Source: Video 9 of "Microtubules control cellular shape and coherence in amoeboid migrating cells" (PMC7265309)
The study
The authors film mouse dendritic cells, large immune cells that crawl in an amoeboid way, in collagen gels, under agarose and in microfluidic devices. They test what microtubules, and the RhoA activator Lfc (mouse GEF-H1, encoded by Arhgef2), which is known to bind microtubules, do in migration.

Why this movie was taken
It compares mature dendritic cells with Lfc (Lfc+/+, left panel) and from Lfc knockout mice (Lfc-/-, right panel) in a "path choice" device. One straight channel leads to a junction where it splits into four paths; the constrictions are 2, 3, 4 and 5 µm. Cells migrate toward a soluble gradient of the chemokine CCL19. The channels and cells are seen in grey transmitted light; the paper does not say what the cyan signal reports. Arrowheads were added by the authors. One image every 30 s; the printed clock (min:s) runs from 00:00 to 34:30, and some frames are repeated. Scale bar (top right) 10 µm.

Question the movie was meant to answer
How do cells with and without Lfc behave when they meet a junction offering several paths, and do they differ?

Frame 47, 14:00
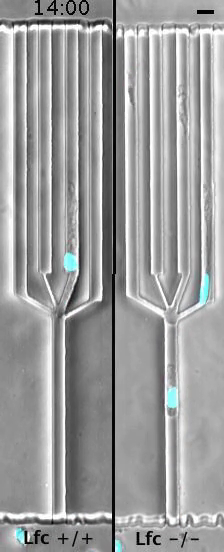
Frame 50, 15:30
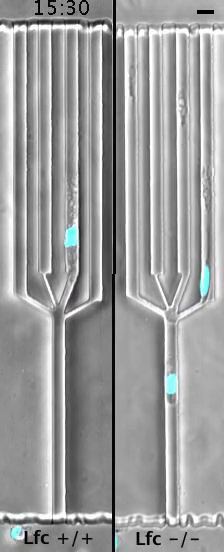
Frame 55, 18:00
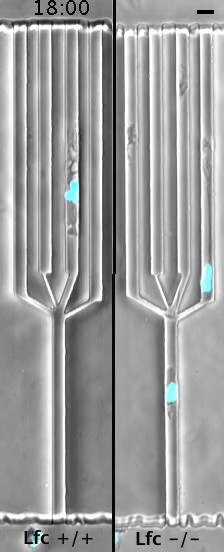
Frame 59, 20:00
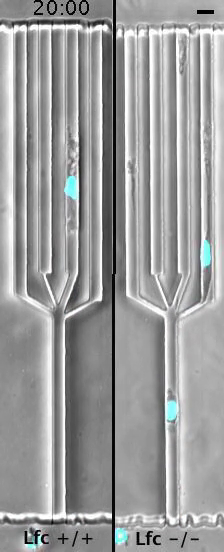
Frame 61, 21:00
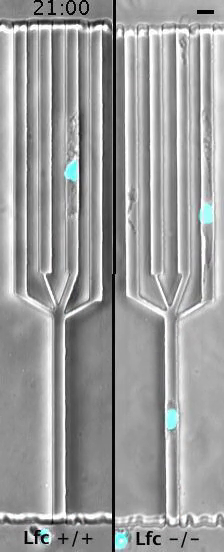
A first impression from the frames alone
The 'detached' outer fragment may still be tied to its cell body, or be following it: it turns back once the two are far apart, then trails the body along the body's own route. Seen: the outer fragment stalls and reverses at about 16:00, after the body has committed to the opposite outer branch. It then crawls to the junction, crosses it at about 28:30 and enters the body's branch. By rough reading of the contact sheets, the distance between fragment and labelled region along the channels falls only modestly between about 17:00 and 34:30 (order of 180 to 130-140 µm), although each travels a comparable or longer distance. The thin process pointing at the junction is kinked at 21:00, straight at 22:00, and the fragment then jumps 15-20 µm. A length-limited membrane tether below detection would explain the turn, the pointed leading process and the route. This weakens the summary's argument that opposite motion proves separation: pieces in two branches, one moving toward and one away from the junction, can be joined by a cable running around it. Against a tight tether: no strand is seen, the fragment waits at the bend from 24:30 to 27:00 while the body moves on, and its process draws back at 30:30. A slack tether, a deposited trail or a secreted attractant could also keep the spacing. The inner fragment leaves alone and does not fit a common tether.

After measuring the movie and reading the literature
Lost cell piece turns back, enters body's channel
In one migrating Lfc-knockout immune cell, a nucleus-free piece that looks torn off turns round, goes back to the junction and enters the channel its cell body took; whether it is still tied to the body could not be tested, and a separate intact cell nearby turned round within about 1.5 minutes of it, so the turn alone does not show a tie.

Not tested, and not testable here: whether the piece is attached. There is no membrane label, cut or gradient tracer. What follows is one piece of one cell.

When dendritic cells meet a fork they push protrusions into several channels and must withdraw all but one. Without Lfc, withdrawal is defective and the authors report rupture into crawling nucleus-free pieces. The first reader saw one such piece turn back and end in its body's channel, and asked whether it was still tied on.

The behaviour is real. The outer piece (1 of 2 arrowed pieces) climbs the left branch, stalls 148 µm from the junction at 15.0-15.5 min, returns at 11-15 µm/min, pauses at the bend, crosses at about 28-29.5 min and enters the right branch behind the body.

The evidence for a tie is weaker than it looked. Spacing is not held: it falls 36 µm while the body hardly moves, then grows by 14 and 22 µm. That disfavours a fixed-length tie; a slack or contractile one remains possible. Velocities are loosely related and no strand is seen, though brightfield could miss a static one. An intact cell in the stem also turns down, at 16.5 min, and up at 24.5 min. Its motion resembles the fragment's (r = 0.70; 0 of 51 shifts reach it). So a reversal here needs no tie.

I do not claim a shared cue. Only 2 of 4 objects in the panel reverse; the inner piece climbs on, the body's velocity is opposed to the second cell's (r = -0.36), and the match fails after 24.5 min. The early r of 0.97 rests on one switch.

Video 5 cuts both ways. 0 of 2 separated outer pieces enter the body's branch; one reverses briefly, and one holds a process at the junction after its body's rear has left, then departs up its own branch. But one inner piece marked as ruptured rejoins its body after 4 of 4 label-free gaps, by a link, contact or re-fusion. Apparent separation is not always final.

Fig 6d draws the fragment back at the bend as a separate outline, without comment, and stops before the crossing. What remains new is the crossing and entry into the body's branch. Self-steering cytoplasts and late retraction of losing fronts are known.

Verdict: observation confirmed; cause undecided, with a free piece (0.5) preferred to a tie (0.25) or following (0.15).

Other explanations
1. Residual thin contractile or slack tie (late retraction of a losing protrusion): about 0.25. For: the turn is at the largest separation (183 µm); the thin end leads toward the junction; active shortening could close the gap with a still body; it takes the body's route; in Video 5 one piece arrowed as ruptured rejoined its body after 4 of 4 label-free gaps, so apparent separation need not be final (contact or re-fusion would look the same). Against: no strand seen; spacing grows 14 and 22 µm; weak coupling; long wait at the bend; an unattached cell also turns. A fixed-length tie is disfavoured; a slack or contractile one is not excluded.
2. Following a deposited trail or a signal from the body: about 0.15. For: it enters the body's branch. Against: the turn starts deep in a branch the body never entered; 0 of 2 separated outer pieces in Video 5 did so; it stalls while the body advances. Untested.
3. Route by chance or path preference: part of the best account. Chance with four upward branches is about 1/4; Fig S5i shows about 40% of cells take the 5 µm path. I did not establish which branch is widest.
4. Artefact (drift, repeats, wrong piece): under 0.05.
5. Other or mixed: about 0.05.

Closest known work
Nearest: PMC7265309 (opened, source). Same: this cell, fragmentation into migratory cytoplasts, direction changes after nocodazole. Left as new: the junction crossing and entry into the body's branch, in one piece.
PMC10150694 (opened, passages): HL60 neutrophil-like cells in bifurcating channels; a losing front, still attached, often retracts to the apex before it can reverse; no fragmentation with nocodazole.
PMC12341899 (opened, passages): enucleated Amoeba proteus cytoplasts keep cell-like migration; different organism, no parent body.
PMC12533555 (opened, passages): kinesin-1 and GEF-H1 in dendritic cells; passages found do not describe fragment return.
PMC7842960 and PMC13419584 (not opened; search abstracts only): fragmentation of migrating cells with failed rear detachment; neutrophil cytoplasts in lung capillaries.

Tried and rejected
Lagged velocity correlation of fragment and body: no clear lag peak. Strand search by transverse profiles and frame-to-frame noise: nothing beyond focus drift, which changes wall contrast late and limits the static test. Tracker points captured by arrowheads at 04:30 and 11:30 were interpolated. Constant spacing as evidence for a tie: rejected (113-183 µm after 15 min). Pointed process as evidence for a tie: rejected, since 1 Video 5 piece with such a process did not follow its body. A cue shared by all objects in the panel: not upheld (inner piece climbs on; body versus second cell r = -0.36). My first version put the free-piece account at 0.55 and called the tie 'not supported'; lowered because a contractile or slack tie was never tested. Searches for fragments rejoining a parent cell found nothing relevant. No tool calls remain for more tests.

